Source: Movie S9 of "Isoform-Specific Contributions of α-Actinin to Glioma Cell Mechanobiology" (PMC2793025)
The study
The authors use siRNA to suppress either of two non-muscle isoforms of the actin-binding protein α-actinin (α-actinin-1 or α-actinin-4) in cultured U-373 MG human glioma cells, and examine cell structure, mechanics and motility. They also combine the knockdowns with drugs acting on the myosin-based contractility pathway.

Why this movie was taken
It belongs to a set of random-migration recordings combining control, α-actinin-1 or α-actinin-4 siRNA with an inhibitor of MLCK (ML7) or ROCK (Y27632). Here the cells were transfected with α-actinin-4 siRNA and exposed to 10 µM Y27632, with the drug added 1 hour before imaging began. The cells sit on collagen-coated tissue culture plastic. Single-panel phase contrast, 10× magnification, no fluorescent marker; grey levels show cell outlines and contents only. One frame every 15 min for at least 6 hours; 28 frames in the file. No clock or scale bar is visible in the first and last frames.

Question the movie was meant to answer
How do α-actinin-4-depleted glioma cells move, and what shapes do they take, while ROCK is inhibited?

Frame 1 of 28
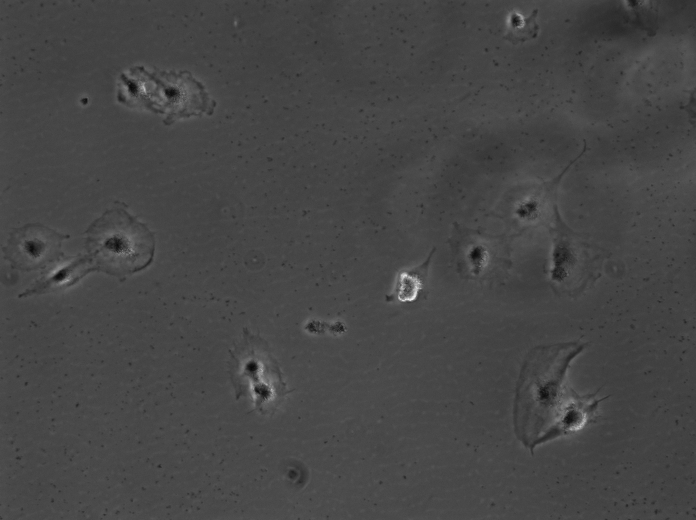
These are sparsely plated human glioma cells crawling individually or in small groups on collagen. Each normally moves by pushing out a thin actin-filled lamella, gripping the collagen through integrin adhesions, and using myosin II to pull the body forward and release the rear. α-Actinin-4 crosslinks actin filaments and helps couple them to adhesions. ROCK sustains myosin II activity by phosphorylating its light chain and inhibiting the phosphatase that would reverse this. With α-actinin-4 targeted by siRNA and ROCK inhibited, the experiment asks how cells spread, move and retract when crosslinking and contractility are disturbed together.

After about an hour in drug, most cells remain attached and well spread. Their thin lamellae barely stand out from the plastic, partly because the field is slightly out of focus, while the thicker, granular region around the nucleus is dark. Shapes vary widely. One cell at lower right holds a broad, smoothly curved edge with pointed corners, which could be the front of a polarised cell, whereas others are rounder with ragged margins. A long, thin process in the group above could be a tail that weakened myosin has failed to retract, but a single frame cannot show this. One compact, phase-bright cell is poorly spread, perhaps detaching, dividing or unhealthy.

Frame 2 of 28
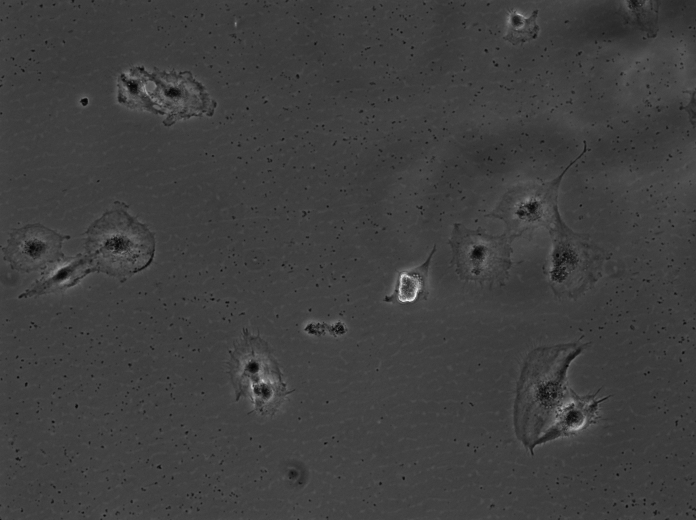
The cells hold their positions and outlines over these 15 minutes. Nuclei stay put, the long process in the right-hand group keeps its tip at the same spot, and the polarised cell at lower right has not visibly advanced its front. Net movement is therefore slow on this timescale, and the adhesions are evidently still holding.

Sharper focus accounts for most of the apparent change. The left cell of that group has a broad, flat lamella fringed with fine spikes, which could be filopodia or retraction fibres left by an edge that withdrew earlier. The long process runs into a smooth concave edge reaching the right-hand cell. Such arcs between anchored points usually mean the edge is under tension, so some contractility probably persists despite ROCK inhibition, perhaps through MLCK. The compact bright cell remains tethered and poorly spread.

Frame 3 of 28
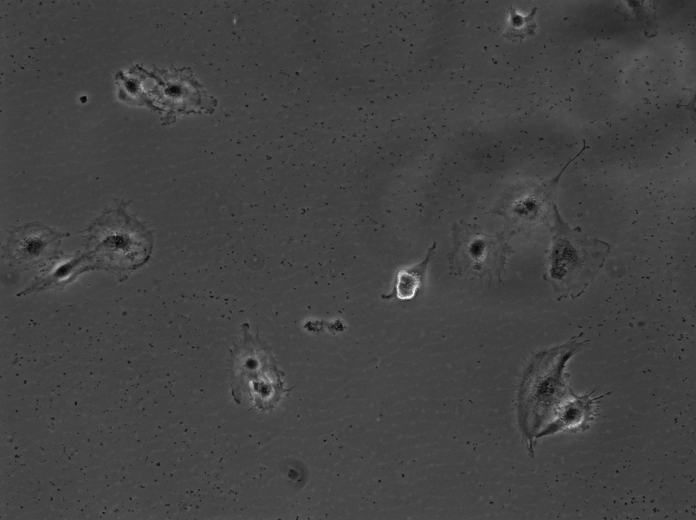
The cells are remodelling their edges faster than they move their bodies, so actin assembly at the margin clearly continues with ROCK inhibited. In the right-hand group, the cell at the base of the concave arc now carries dark, curved ruffles along its outer and lower margins, where the edge was faint before. Ruffles like these usually form when Rac- and Arp2/3-driven actin growth lifts a lamella that has not gripped the collagen. The upper cell of the lower-middle pair has gathered a blunt, dark-tipped protrusion at its top.

The broad cell at lower right does the opposite: its convex edge has drawn in slightly, leaving a fringe of fine fibres that are probably retraction fibres still held by adhesions. My first note's reading of that edge as a migrating front therefore looks doubtful. Its withdrawal suggests some residual contractility, although loss of adhesion or membrane tension could contribute. Nuclei barely shift and the long process keeps its tip anchored, so this edge activity is not yet producing clear migration.

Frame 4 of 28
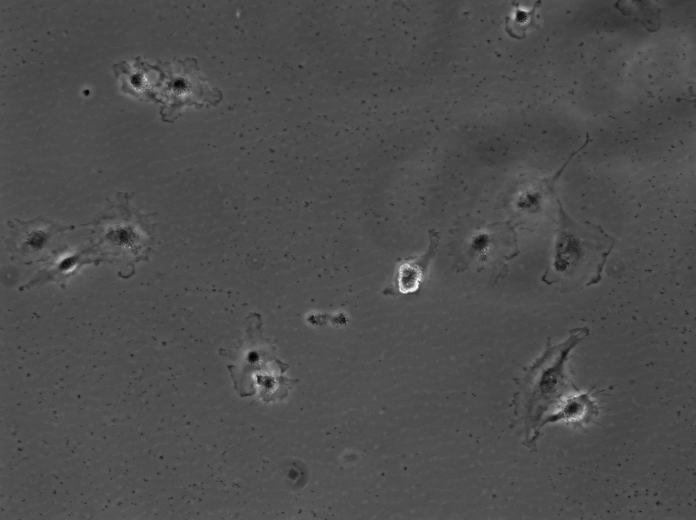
Cell margins across the field now change character together: spiky or smoothly bowed edges give way to scalloped, ruffling lobes. The left cell of the right-hand group has replaced the spikes facing its neighbour with a curved lamella, and the right-hand cell's scattered ruffles have joined into a more continuous dark rim. The lower-middle pair and the upper-left pair show similar blunt lobes. Rac- and Arp2/3-driven actin growth is probably gaining over actomyosin bundling, as ROCK inhibition commonly causes in other cells.

The broad lower-right cell loses its smooth convex border; its margin is now ragged, while its upper tip opens into a small fan. That looks more like an edge being reorganised than the simple contractile withdrawal I suggested earlier.

Such synchrony suggests a shared cause. Continuing drug action is possible, but Y27632 usually acts within minutes, so a medium or temperature disturbance cannot be excluded. Nuclei barely move relative to the plastic, and the long process remains extended.

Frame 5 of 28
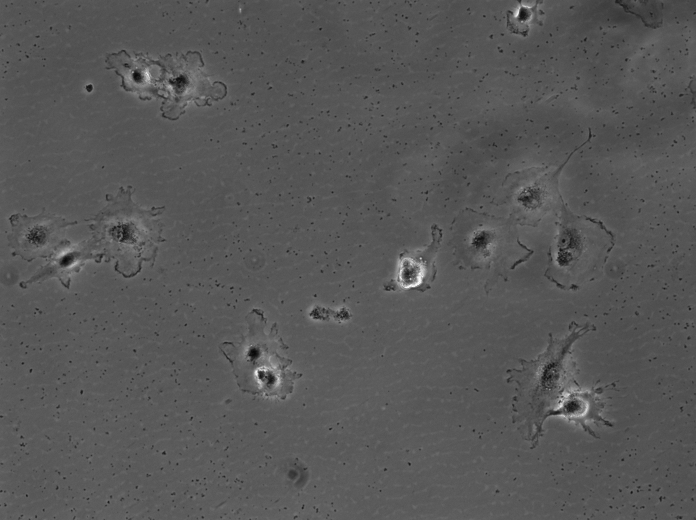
The cells are now spreading outward on several sides at once, so the edge changes of the last interval have become real lamella growth. In the upper-left pair, broad ruffled lobes reach further onto the plastic while the nuclei stay put relative to the debris. The broad lower-right cell pushes its ragged flank out again, and its smaller neighbour extends several dark-tipped processes. Better focus reveals some faint margins, but does not explain these new outlines.

Arp2/3-driven actin assembly is probably outpacing myosin's inward pull. With ROCK inhibited, and crosslinking probably weakened, no single front dominates, so the protrusions may pull against one another and leave the body in place.

The compact bright cell opens a thin lamella beside its process although its body remains tall, making my earlier suggestion that it was detaching or unhealthy less likely. The long process and concave arc persist, so some tension or firm anchorage remains.

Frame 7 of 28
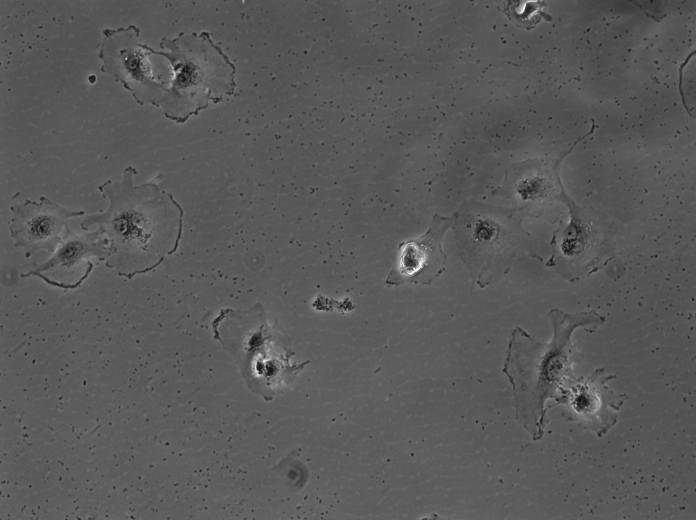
The cells have merged their separate lobes into broad, continuous lamellae, so actin growth is now coordinated along much longer stretches of edge. In the left group, the largest cell replaces its spiky outer side with a wide curved sheet, and its spindle-shaped neighbour opens a crescent-shaped lamella along one flank. The upper-left pair fills in its scallops and spreads outward, enlarging the gap between the cells. The broad lower-right cell rebuilds its ragged flank and widens its forked tip.

Several cell bodies also flatten: the upper-left cells lose much of their halo and their nuclei become clearer. Lower cortical tension would probably let them flatten while Arp2/3-driven protrusion continues, although recovery from a handling disturbance could look similar.

My last note's view that no single front dominates needs revising for the large left cell. Nuclei still move little relative to the plastic, and the long process keeps its anchor, so this remains mainly spreading. The compact cell extends its lamella to meet its neighbour while its body stays tall.

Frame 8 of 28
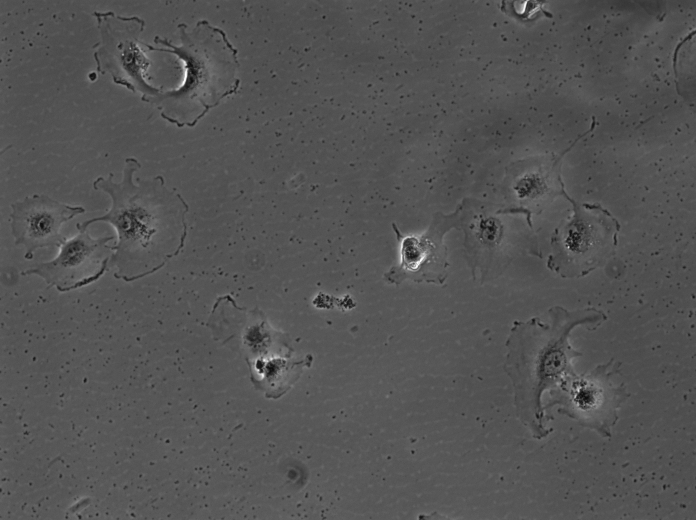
Some cells are moving from spreading to translocation, most clearly in the upper-left pair, which is pulling apart. Their outer lamellae push forward while the inner margins draw into smooth concave arcs, enlarging the gap but leaving narrow bridges above and below. The right cell's nucleus shifts outward relative to the debris and now lies close to its bright, steep inner edge, so cytoplasm is probably being carried forward faster than that rear edge can flatten. My last note's "mainly spreading" no longer fits this pair. Traction from the outer lamellae, with residual myosin tension along the rear, could do this despite ROCK inhibition.

The large left cell also polarises, advancing its curved front slightly and leaving concave edges toward its neighbours, one of which fills out its crescent-shaped lamella. The compact cell keeps its new lamella against its neighbour and puts out a short spike from the opposite, bare side, so it is still protruding although its body stays tall. The long process still holds its anchor, and the lower-right nuclei barely move.

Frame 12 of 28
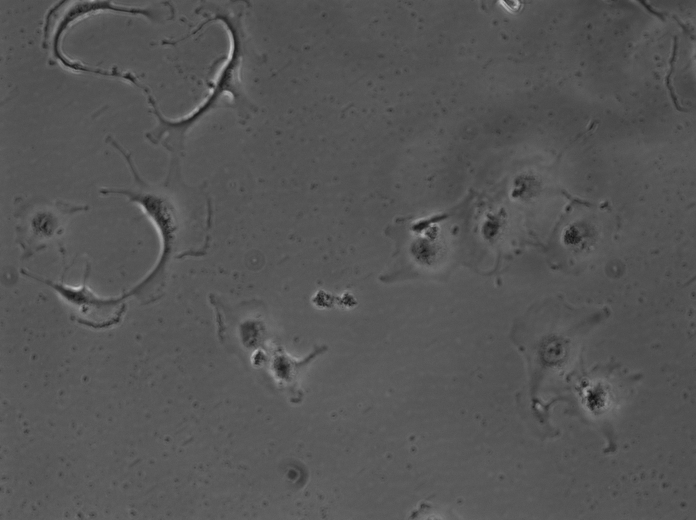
Several cells now migrate, and they do so by stretching, because their fronts and bodies advance faster than their rear anchors release. The upper-left cells separate steadily, their bodies bending into crescents around deep concave rears and drawing narrow tails between them. The large left cell and its spindle-shaped neighbour also move apart, their nuclei shifting forward against bright rear edges. Lamellipodial actin growth probably pulls the bodies forward. With ROCK inhibited, myosin may be too weak to detach the crescent ends, although residual tension keeps the arcs smooth. In monocytes too, this inhibitor leaves elongated trailing ends, probably where adhesion is strong [PMC4848558].

The large cell's upper lamella withdraws between anchored points, leaving slender arms, but one arm's tip also creeps outward, so it is not purely a passive tail.

In the right-hand group, nuclei hardly move and the long process keeps its tip anchored; its shaft looks faint because the field is drifting out of focus. The compact cell flattens and spreads, so my early idea that it was detaching was wrong.

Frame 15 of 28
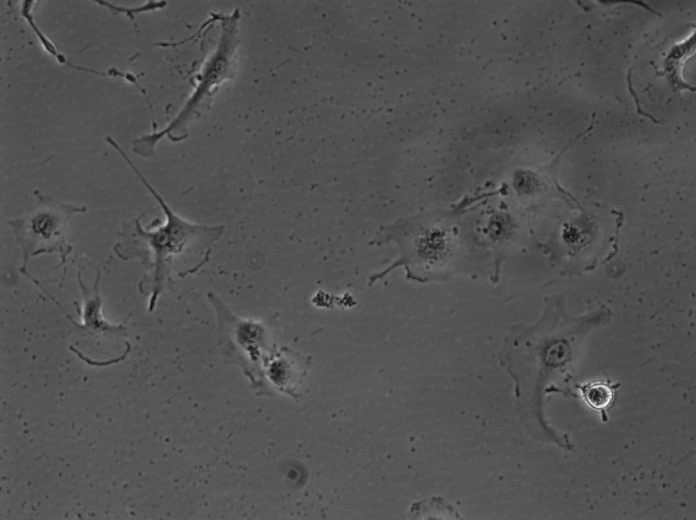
The stretched cells now release some rear contacts, and crescents prove temporary shapes. The large left cell parts from its spindle-shaped neighbour, then opens a new lamella directly from its former concave rear. Its nucleus turns toward its lower process while one upper arm draws out into a straight tail with a fixed tip. Losing that shared anchorage probably relaxed the arc and let Arp2/3-driven protrusion restart there, with weak contractility leaving the tail unretracted. The neighbour follows its advancing crescent front, trailing thin strands. The remaining upper-left cell straightens and flattens, its link to its departing partner thinned to a beaded thread.

The small lower-right cell draws in and abruptly rounds up, still tethered by fibres. This may be mitotic rounding or detachment; either way, ROCK inhibition has not abolished rounding.

The right-hand group's long process still reaches its cell and holds the same anchor, so its adhesion has now lasted more than three hours.

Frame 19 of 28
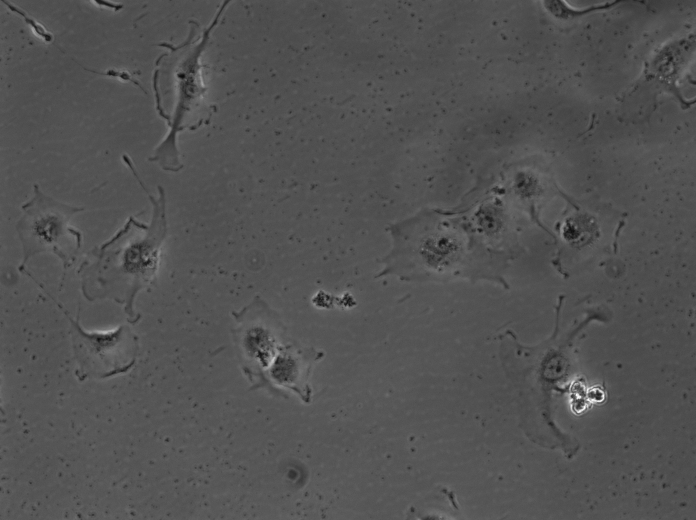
The small rounded cell at lower right probably divides, and abnormally: it stays spherical for most of this hour, withdrawing or losing most of its tethers, then within one frame becomes about three bright lobes. Such a long round phase followed by abrupt partition fits multipolar mitosis, common in aneuploid glioma cells, but large blebs, failed cytokinesis under ROCK inhibition, or death remain possible. Whether the lobes respread will help decide.

Elsewhere, some anchored rears let go while others hold. The beaded thread joining the upper-left cells parts from the remaining cell within one frame, and its beads stay on the plastic, so it probably broke or detached under tension. The large left cell's tail tip holds for about half an hour, then slides toward the body, so my "unretracted" no longer holds, while its lamella expands from the former rear and its nucleus follows. The right-hand group's long process, by contrast, keeps its tip in place. The spindle-shaped neighbour brings its body up behind the crescent front. The remaining upper-left cell spreads sheets from both flanks. Meanwhile the broad lower-right cell's lamella withdraws between two thinning arms. Retraction therefore persists but is uneven, with residual contractility or elastic recoil probably driving it.

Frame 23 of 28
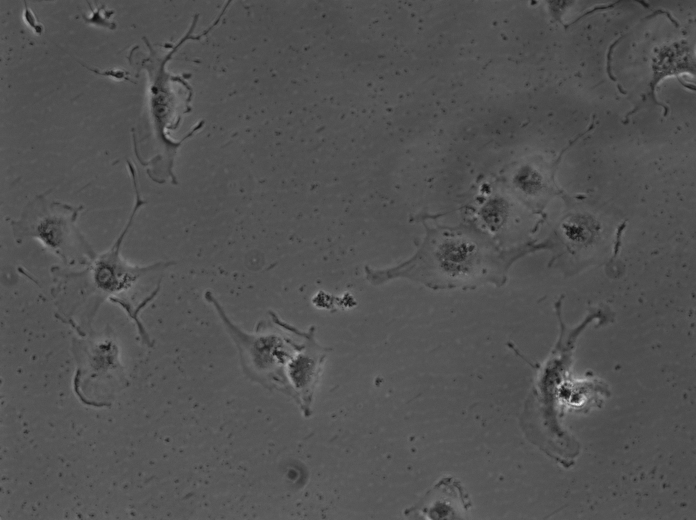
The rounded cell at lower right respreads, so death now looks unlikely: within one frame its lobes lose most of their bright rims, then they flatten while a ruffled lamella opens outward. Whether it became two or three daughters, or one that failed cytokinesis, cannot be resolved.

Several cells become branched as lamellae collapse between points that stay anchored. The large left cell moves its nucleus away from its upper tail, whose tip now nearly stops sliding, so the tail thins, lengthens and bends at a kink instead of coming in. Its lower side also becomes forked. The lower-middle pair shows another route: one cell quickly pushes a corner outward, then keeps it as a long arm, so not every process is an unreleased tail. Weak contractility and crosslinking probably limit gathering of these arms into one body.

Release still happens: the spindle-shaped neighbour loses its long strand, leaves a fragment behind, and its taut rear flattens. The upper-left cell's right flank withdraws into a deep arc, then sends ruffles back across it.

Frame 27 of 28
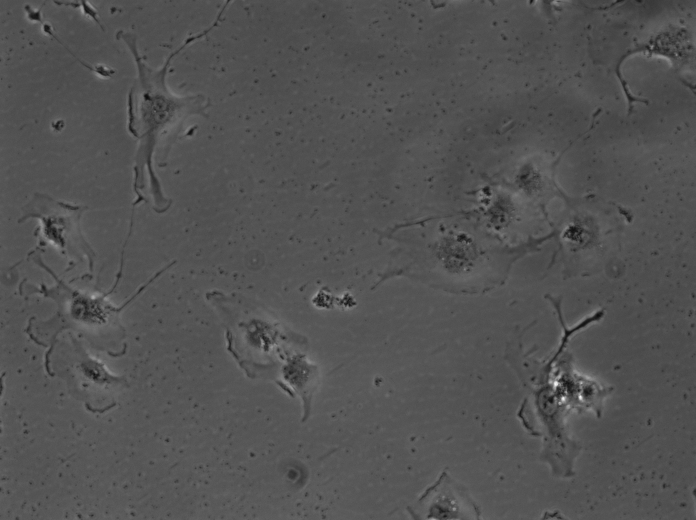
The large left cell now migrates as a directional unit: it fills its lower fork with a broad lamella, then brings its nucleus about a cell-body width toward its lower neighbour. Its upper tail thins to a thread whose anchor holds, and the upper-left cell's lower lamella grows down to touch that anchored end. The right arm becomes a straight strand with a fixed tip. A taut, bright rear arc forms between these anchors, then softens as the upper thread bends slightly, so tension there has probably eased.

The lower-middle cell likewise runs a ruffled edge beside its long arm and turns it into a wide sheet, with its nucleus following. Branches can therefore be absorbed by renewed actin protrusion, without pulling the arms in, so my last note overstated how persistent they are. The upper-left cell also fills its flank arc. The broad lower-right cell moves its nucleus about one nuclear diameter toward its lower lamella, stretching its upper arms into a thin, Y-shaped stalk behind it. The upper-right cell becomes a crescent, with a bright concave rear hanging from a forked arm while lamella remains at its front. Within the respread area of the formerly rounded cell, two dark granular bodies lie side by side, probably two nuclear regions; whether membrane separates them, and what became of a third lobe, stays unresolved.

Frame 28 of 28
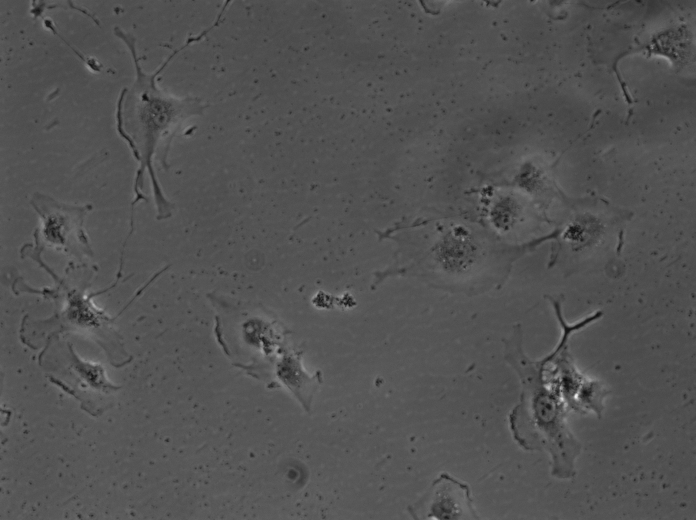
The large left cell keeps moving away from its old anchors, and its rear tightens again. Its body shifts slightly outward while the bright concave edge between the two arms deepens, so the easing of tension I inferred last time was brief at most. The upper thread now bends sharply at a bead that has not moved, which suggests it is pinned there rather than slack. The right arm thins at its base and its tip creeps inward slightly, as if that adhesion is beginning to slip.

Protrusion continues elsewhere: this cell's lower lamella advances, its lower neighbour extends a longer ruffled front ahead of a deepening rear arc, and a spread cell in the lower-right cluster fills its flank into a smooth lobe. The upper-right cell's arm loses its side branch, while the Y-shaped stalk persists.

The movie therefore ends with active actin-driven fronts and slow, uneven rear release. Without matched controls in view, the separate contributions of α-actinin-4 loss and ROCK inhibition cannot be distinguished.

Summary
These glioma cells crawl by coupling actin-driven lamella growth to integrin grip on collagen and actomyosin retraction. Here α-actinin-4 crosslinking and ROCK-dependent contractility should both be reduced. At first (0–30 min) the cells were spread and nearly stationary. By 45 min margins in several separate groups had become scalloped and ruffled, and by 90–105 min many cells had built broad, continuous lamellae. Some then translocated. The upper-left pair pulled apart from 105 min, bending into crescents with taut concave rears, and the large left cell parted from its spindle-shaped neighbour by 210 min. Rear release was uneven: some strands parted and left fragments (by 225 and 330 min), one tail slid inward and then stretched into a beaded thread (240–405 min), and the right-hand group's long process stayed anchored throughout. New lamellae opened from former rears and filled in forks, so shapes kept changing. One lower-right cell rounded by 210 min, became about three lobes by 270 min and respread by 330 min. At 405 min fronts were still active and several rears remained anchored.

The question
The movie answers this partly. The cells can still move, but unevenly: little beyond edge remodelling early (frames 1–4), broad spreading by frames 7–8, then separation and directional migration in some cells (frames 8–28), while the nuclei of the right-hand group's three original cells moved little. Shapes include wide ruffled lamellae, crescents, branched cells and long thin tails (frames 8, 19 and 28). Smooth arcs and retracting tails suggest that some tension survives. In the study's companion recordings, crescents and long tails also formed in control and α-actinin-1 siRNA cells given Y27632. They were not evident in α-actinin-4 siRNA cells without drug or with ML7, whose outlines stayed more compact. These shapes therefore seem to follow ROCK inhibition rather than α-actinin-4 loss, as in monocytes, where Y27632 elongates trailing ends [PMC4848558]. That compares single fields of differing density. Knockdown and drug action cannot be verified from phase contrast, and α-actinin-4's own contribution remains open; in fibroblasts its loss raised contractility [PMC2978680].

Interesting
1. The lower-right cell split into about three lobes (frame 19) and later respread, with two dark granular bodies visible by frame 25. This could be multipolar mitosis, or blebbing with failed cytokinesis under ROCK inhibition. Confidence in an abnormal division is moderate, and in the daughter number low. Imaging labelled chromatin, centrosomes and membrane would decide, with drug-free controls.

2. Separate groups changed edge behaviour together by about 45 min of imaging. In fibroblasts, Y27632 drives protrusion within a 30-min pulse [PMC4766498], yet this drug was added an hour earlier. The α-actinin-1 siRNA field in Y27632 and the α-actinin-4 siRNA field in ML7 share this movie's focus changes and early stage drift, and their edges also woke at about 45–75 min, more mildly in ML7. Recovery from a shared temperature or medium disturbance is therefore a strong alternative to slow drug action. Confidence is high in the change and moderate in a shared cause. Vehicle controls in the same session, drug addition during imaging and a Rac activity sensor would test it.

3. Some tails became beaded and left fragments on the plastic (frames 16, 20 and 28). Weak rear release may let tails tear. A sudden rise in tension can bead a membrane tube, an early step in migrasome formation [PMC9950420], so some beads might be migrasomes. Confidence in tearing is moderate, and in migrasomes low. Membrane, paxillin and tetraspanin-4 imaging, plus Y27632 washout, could distinguish these.

